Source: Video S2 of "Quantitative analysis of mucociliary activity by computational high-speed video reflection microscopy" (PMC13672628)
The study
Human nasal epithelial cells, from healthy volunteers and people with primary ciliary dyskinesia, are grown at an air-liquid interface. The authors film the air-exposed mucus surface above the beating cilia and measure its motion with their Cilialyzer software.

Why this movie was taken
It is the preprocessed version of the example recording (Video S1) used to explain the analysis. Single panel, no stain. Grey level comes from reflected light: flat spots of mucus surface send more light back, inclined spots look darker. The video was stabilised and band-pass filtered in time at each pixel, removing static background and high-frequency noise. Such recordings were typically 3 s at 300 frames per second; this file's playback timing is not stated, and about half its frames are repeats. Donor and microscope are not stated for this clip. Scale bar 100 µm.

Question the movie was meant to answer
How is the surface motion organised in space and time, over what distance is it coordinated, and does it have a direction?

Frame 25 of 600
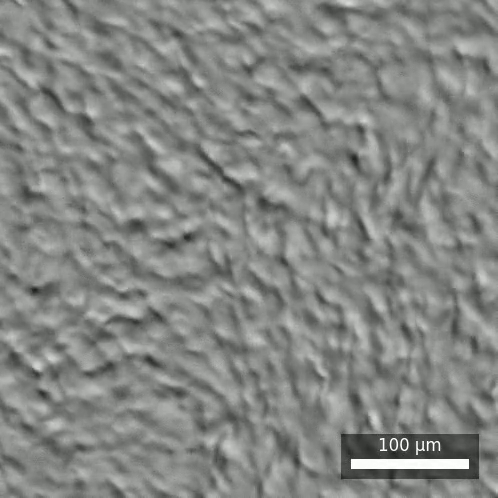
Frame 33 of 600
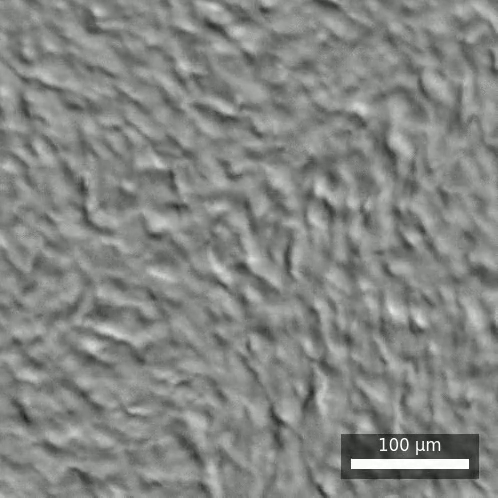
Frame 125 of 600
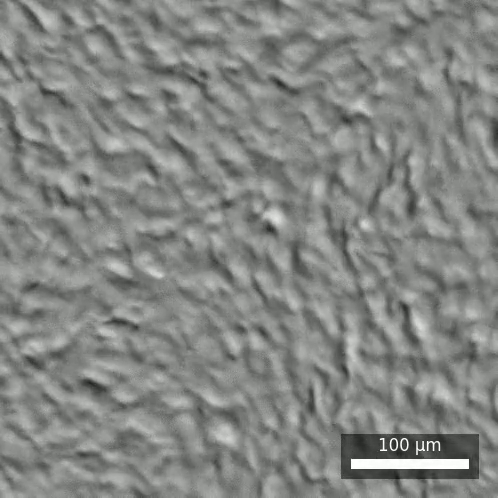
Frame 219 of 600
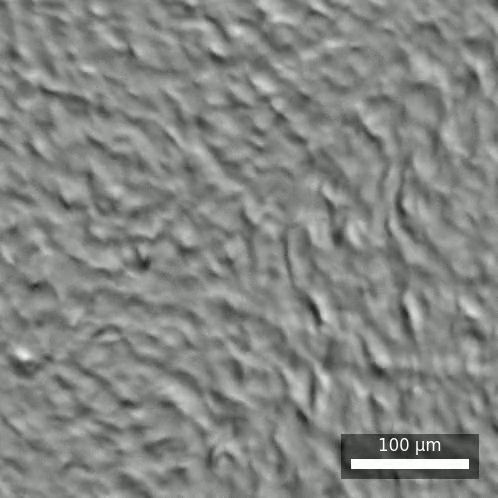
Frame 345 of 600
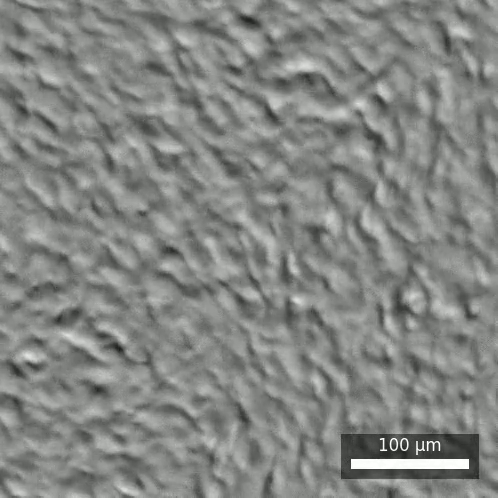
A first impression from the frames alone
The crease may be one nearly straight line across most of the epithelium, not just a feature of the diagonal-steep border. SEEN: Oblique segments appear at different times along the diagonal-steep border (137, 188, 325, 359, 599), through the centre (125, 411), and toward the flatter domain's outer edge (342, 547, 564). By eye they fall close to one oblique line roughly 300 µm or longer, though no single frame shows it all. Frames 325 and 411 show the longest stretches. The line runs roughly across the diagonal ripples and far exceeds the 20 to 30 µm over which phase is shared. INFERENCE: A stretched mucus strand or fold rocked by many independent cell groups would light up piece by piece like this. A tissue boundary between cilia alignments, or a static line leaking through the filter because of residual stabilisation jitter, are alternatives. If it is a strand, it could mechanically link cells well beyond the wave coherence length. The notes described only the border part, slightly over 200 µm.

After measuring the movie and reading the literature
A fixed, nearly straight dark band crosses mucus
In one recording, a nearly straight, motionless dark band about 320 µm long crosses the mucus above beating nasal cells; short pieces of it flicker out of step, and nothing shows that it ties distant cells together.

Cilia under this mucus beat in small patches, each in step over only a short distance. The first reader saw oblique dark segments at different moments and proposed that they belong to one line, possibly a mucus strand joining distant cells. The line is there, in one recording. The strand is untested, since nothing was stained, washed or refocused, and the one available test of a link, shared phase, came out against it.

The best evidence is the unfiltered version of the same recording. A dark band runs from the left edge through the centre towards the upper right for about 320 µm. In five of five filter settings it is the darkest line inclined 10-70°, by margins from clear to slight; lines along the ripples are darker still. The band width used was chosen after a narrower filter failed to single it out. It holds position within 0.8 px, but wanders by about 25 px and is weakest at the right. In the filtered movie, 11 of the 14 strongest dark events at 36° fall on it, though only 5 of 14 at 32°, and five of the reader's ten frames match. Surrogates are exceeded, but at many angles, so that test is not specific. Jitter is excluded as the source.

The band's averaged contrast varies at the beat, about three times or more above parallel lines; a 16° line through the same spot is similar, and pixel variability is not raised. Coherence along it falls within 15-20 µm to the level of control lines. Short-range coherence shows the measure can detect locking. Pieces thus flicker out of step; that separate cilia patches drive them is inference.

A border between cilia orientations explains it only partly. At the right, crest angle turns about 45°, but the weakest alignment lies 35-50 µm below the band; at the left the turn is gradual, and beat rate is equal on both sides.

The best account is a fixed trough or fold, because inclined mucus looks dark in this method. A strand, tissue ridge, membrane mark or shading remains possible, and the whole background is immobile, so immobility does not tell the layer. The second recording shows irregular dark bands but no equally clean line. The paper's text, as far as read, does not mention it; no figure files were available. Ciliary domains are known, and so are long mucus strands (abstract only). The modest lesson: temporal filtering hides fixed relief but leaves its beat-driven flicker.

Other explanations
1. Stretched mucus strand: 0.12; strand passing force between distant cells: under 0.03. For: long, nearly straight, fixed; mucus re-forms 24-48 h after washing. In-phase coherence at 15-20 µm is 0.10-0.24 on the band against -0.14 to 0.02 on 2 parallel lines, but a 145° control gives 0.16 and 0.05. Against: in-phase part within -0.05 to 0.06 from 30 to 121 µm and scattered (-0.10 to 0.14) at 161 µm; at 161 µm in a check values reach -0.24 near one edge of the band, about 3 sd of the pool and opposite in sign. Long-range lack of phase sharing does not exclude a slack strand.
2. Border between cilia alignments as the sole cause: 0.10 (it may coexist). For: at the right, crest angle turns about 45° and alignment dips. Against: that dip lies 40-60 px (35-50 µm) below the band; at the left the turn is gradual; beat rate is the same on both sides (17.5-17.6 cycles).
3. Membrane scratch, fixed debris or shading: 0.15. Not excluded; the whole background is immobile (drift at most 0.2 px), so immobility does not identify the layer.
4. Chance alignment of unrelated dark patches: 0.06, higher for the weak right third alone. Against: rank in 5 of 5 raw settings. The surrogate test is not specific enough to settle it.
5. Static line leaking through by jitter: 0.02. Fitted shifts under 0.1 px rms explain 0.02% of filtered variance on average, 0.1% at most.

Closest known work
Nearest opened paper: PMC5799192 (opened, keyword passages): bronchial cultures have ciliary domains with circular beat order, from tens of microns to centimetres. Same: neighbouring regions of different ciliary orientation. Differs: the passages read describe no fixed linear feature.
Not opened, abstract openings only: PMC10661087, bundled MUC5B strands, up to millimetres long, from submucosal glands, turning across the flow; same: long mucus lines across flow; differs: gland-made and moving, whereas this band is stationary. PMC7242329, hydrodynamic alignment of beat direction. PMC4975472, simulated shape of the air-mucus interface in cultures.
Left as new: one fixed, nearly straight band on an ALI mucus surface that flickers piecewise at the beat.

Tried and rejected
Whole-field variance and skewness maps: too patchy. Narrow-ridge Radon of the raw mean did not single the line out; a wider band profile of about 20 px did (a check against), so the width was chosen after seeing the band. The first oblique-energy maps mainly showed where ripples of that angle live. Whole-line kymographs looked coherent, but segment coherence showed no long-range locking. Surrogates proved unspecific. A check failed from memory and a check from a missing library.

